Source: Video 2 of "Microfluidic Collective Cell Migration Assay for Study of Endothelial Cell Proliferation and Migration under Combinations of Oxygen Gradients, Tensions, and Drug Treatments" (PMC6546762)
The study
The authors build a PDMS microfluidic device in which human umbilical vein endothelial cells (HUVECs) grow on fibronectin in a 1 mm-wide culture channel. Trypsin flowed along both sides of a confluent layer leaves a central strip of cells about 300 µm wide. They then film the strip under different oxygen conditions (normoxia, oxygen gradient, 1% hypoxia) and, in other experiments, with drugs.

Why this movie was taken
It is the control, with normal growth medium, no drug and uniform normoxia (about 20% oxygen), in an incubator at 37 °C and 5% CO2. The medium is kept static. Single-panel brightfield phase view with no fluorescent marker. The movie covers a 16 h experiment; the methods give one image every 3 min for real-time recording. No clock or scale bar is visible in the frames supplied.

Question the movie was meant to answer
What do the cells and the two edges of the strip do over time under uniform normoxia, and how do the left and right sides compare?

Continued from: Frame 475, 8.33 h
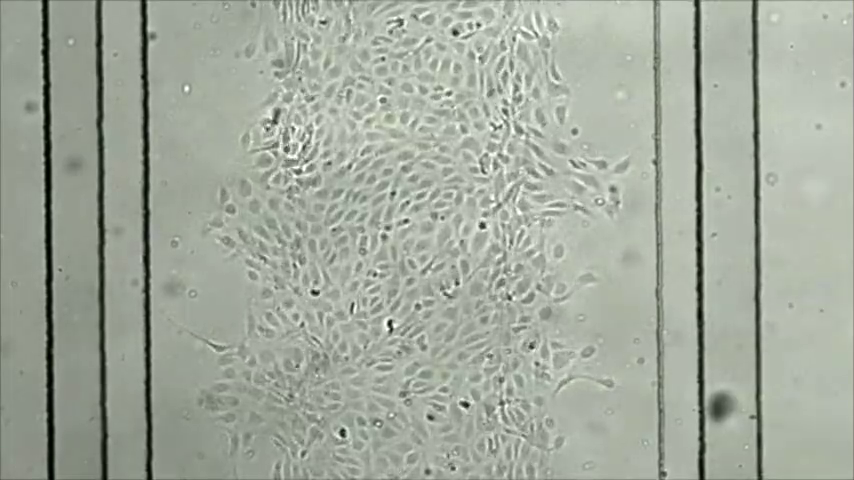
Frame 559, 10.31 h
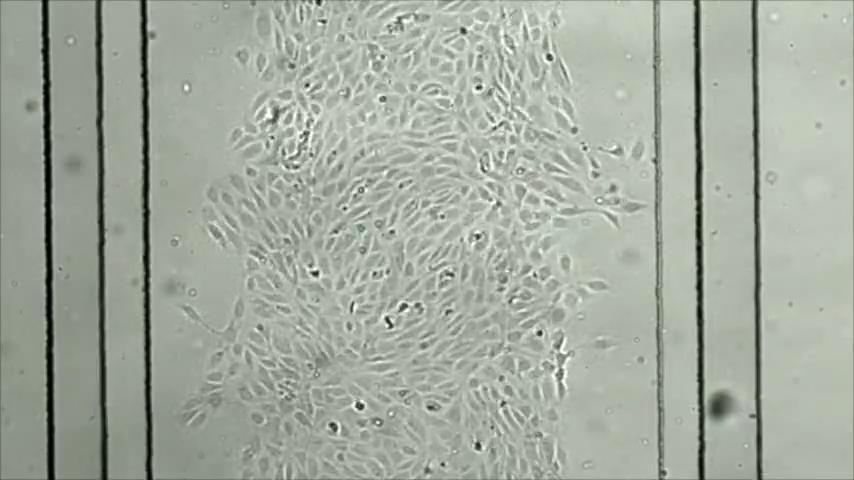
The endothelial sheet's core is now reorganising behind the advancing fronts. Between about 8.7 and 9.7 h the rounded, cobblestone-like upper-middle cells become spindles in continuous arcs, several bending toward the right outgrowth, and their local alignment rises measurably and stays high. Leaders probably put tension on followers through VE-cadherin junctions; in other HUVEC sheets followers align behind leader cells over about 250 µm (PMC4776176). Active swirling, common in confluent endothelium, could do the same. So the core is less quiet than I described.

The right upper-middle leaders gain roughly 30–50 µm; one loses visible contact with the sheet and nears the channel wall. On the left, the upper and lowest cells gain about 20–35 µm while the mid-height bulge nearly stalls, and a cell body appears far along the lower spindle's process.

The low right leader fails: still a refractile spindle at 9.32 h, it rounds up by 9.51 h next to its follower and is back against the sheet as a dark, ragged body by 9.98 h, having travelled some 70 µm inward in about 40 minutes. That is too fast for ordinary crawling, suggesting adhesion loss and recoil along its tail, possibly death. Dark bodies in the core show no clear increase over this interval.

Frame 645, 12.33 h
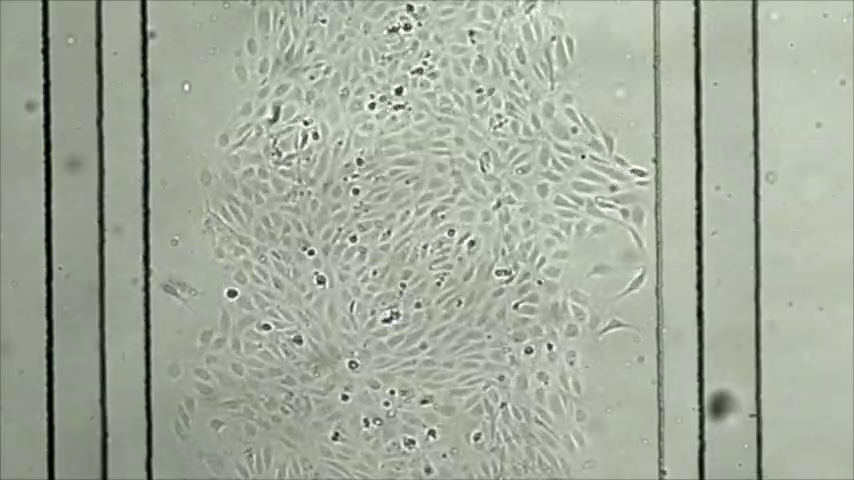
The right endothelial front closes on the channel wall, with leaders dividing as they go, while cell death spreads through the core. In the upper-middle group, followers close on the pioneer that had lost contact with the sheet, and the shoulder gains roughly 50–70 µm. A leader there rounds up at 11.34 h and splits at 11.86 h, as does a spindle just below; daughters elongate toward the wall, so division replenishes the front. By 12.33 h the foremost cells lie some 15–20 µm from the wall, and some below curve alongside it. The left gains only about 10–30 µm, so the right is clearly ahead, though nothing imposed favours it. Beside the lower left spindle, a round cell appears on empty floor at 10.78 h and flattens by about 11.1 h, probably a floating cell reattaching; the spindle loses its visible link to the sheet.

In the core, strongly dark bodies roughly double between 10.4 and 12.0 h. In the upper interior several sites turn granular, then break into dark round bodies that remain for an hour without respreading. This favours apoptosis over mitosis, and over settled debris as the main source. No holes open, probably because neighbours close beneath dying cells. Crowding, static medium and late trypsin damage are possible causes.

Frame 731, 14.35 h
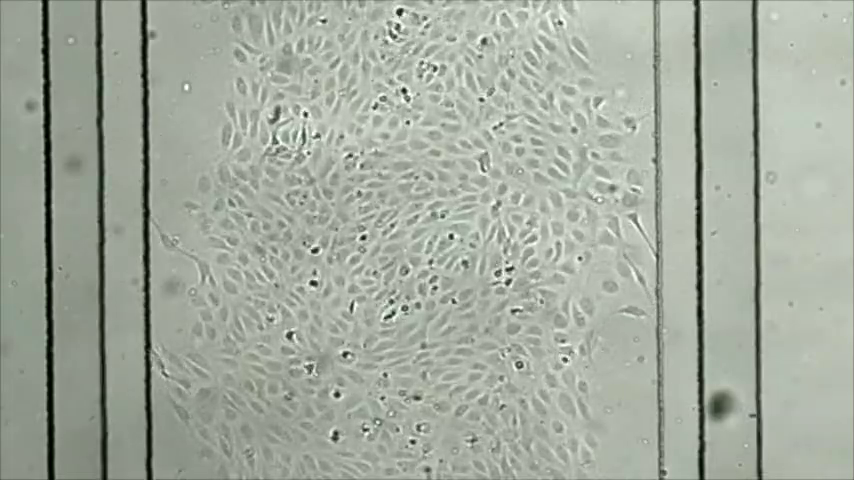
The right endothelial front is changing from streaming outward to filling in behind cells that meet the wall, which they touch at about 13.0–13.2 h. In the upper-middle group, narrow, outward-pointing followers become broader and more cobblestone-like, and cells below occupy much of the gap between the sheet and its scattered pioneers. Blocked leaders and restored neighbour contacts probably reduce Rac-driven polarity and traction, though crowding alone could round these cells. Pioneers remain mobile: one near the wall stretches as a spindle from about 13.3 to 14.0 h, then compacts, while others lie partly along the wall.

The left also reaches its wall, first by the spindle's fine tip at about 12.5 h, then by pointed cells of the lower group near 14.2 h; the spindle appears linked to the sheet again. Its upper border gains least, about 20 µm, so the right still leads overall. The left margin both divides and loses cells: a round cell there splits at 13.36 h, while another, which had appeared on bare floor at the margin, turns granular by 12.6 h and is gone by 13.9 h.

Right of centre, a bright-rimmed cell breaks into several dark bodies by 12.66 h, which persist without respreading. This supports apoptosis; again no hole opens around them.

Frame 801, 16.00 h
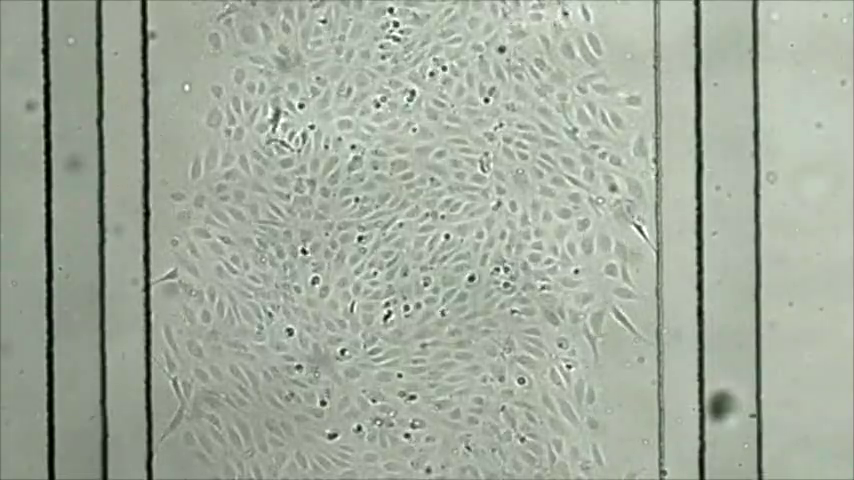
The endothelial sheet ends the run still filling in behind its leaders, and its left edge is catching up. The upper left border, long the laggard, gains roughly 30 µm as a broad row of cells and still divides: a border cell there splits at about 15.4 h. Mid-height followers engulf most of the room around the long spindle, leaving a small, compact cell against the wall. On the right, the upper shoulder advances by roughly 20 µm, and followers narrow the gap behind the wall pioneers; the lower right barely moves. One dark, compact leader, tethered to the wall by a thin process, loses that process at about 15.0 h and flattens within minutes beside its neighbours. It has respread, apparently trading a failed outward hold for a place in the row.

Cells in the central arcs have become shorter and rounder, and their alignment stays well below its mid-run peak, suggesting tension or polarity has eased as neighbours re-packed. Dark bodies persist without holes, so the monolayer tolerates this probable apoptosis.

Thus, under uniform normoxia, both edges migrate, with division in the sheet and at both margins. The right led for much of the run, through local leaders, but the remaining gaps to the two walls now match within the measurement; one field gives no evidence of imposed directionality.

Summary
Endothelial migration outward from a strip depends on border cells gripping fibronectin, protruding and drawing neighbours with them while the sheet stays closed. For about the first 0.7 h neither front advanced measurably, probably while border cells recovered from trypsin; single cells began respreading within about 0.2 h and most had done so by 2 h. By 3.4 h pointed groups were advancing on both sides, and by 8.3 h fingers and a few loosely linked leaders stood well ahead. Some leaders failed: a left pioneer fell back at 4.3 h and a low right one recoiled into the sheet by 10 h. A left-side tip touched its wall at about 12.5 h and right-side leaders reached theirs by about 13.2 h, while followers filled in behind. Paired bodies that then flattened indicate divisions in the core (1.3, 2.8–3.0, 4.0–4.5 h) and at both margins (right 7.1, 7.6 and 11.9 h; left 8.0, 13.4 and 15.4 h), so cells divided while migrating. Dark bodies, probably mostly apoptotic, roughly doubled between 10.4 and 12.0 h without opening holes. Integrins, Rac-driven actin and VE-cadherin coupling are known from other work to drive such movement; brightfield does not show them.

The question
Under uniform normoxia both edges migrate outward and the strip spreads nearly across the channel. The frames at 0.00 and 0.56 h show matched, stalled edges; 8.28 h shows two ragged fronts, with the right ahead mainly through its leaders; 16.00 h shows matching open gaps, about 55–60 µm on average. Each broad front gained roughly 175–185 µm, about 11 µm/h, taking the channel as 1 mm wide; HUVEC fronts released from a blocker in another assay moved at about 30 µm/h (PMC4776176). The right's lead, at most about 30 µm on average, therefore fits the middle of the run better than its end, when the wall also limited its leaders. The movie clearly answers what the edges do, but only partly whether they are equivalent: it is one field.

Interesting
1. The sheet's area grows about 1.7-fold without gaps, yet many cells stay compact. Division clearly adds cells, but spreading, entry from outside the field and an occasional floating cell reattaching could contribute. The expansion is certain, each share is not. Count nuclei with a live stain, with and without a division blocker.

2. Dark bodies gather mainly in the core while the layer stays closed. Most formed in place, some after cells turned granular, and few arrived abruptly. They also accumulate in the paper's hypoxia and oxygen-gradient movies, so normoxia is not the cause; crowding, static medium or late trypsin damage could be. I am moderately confident of apoptosis, less of its cause. Image a caspase reporter with a junction marker, and compare uncut layers and gently perfused medium.

3. Between 8.7 and 9.7 h, core cells align in arcs, some bending toward the right outgrowth, then shorten by 16 h. Leaders may transmit tension through junctions, or the core may swirl by itself. The reorientation is measurable, its cause a guess. Track cell flow while ablating leaders or blocking VE-cadherin.

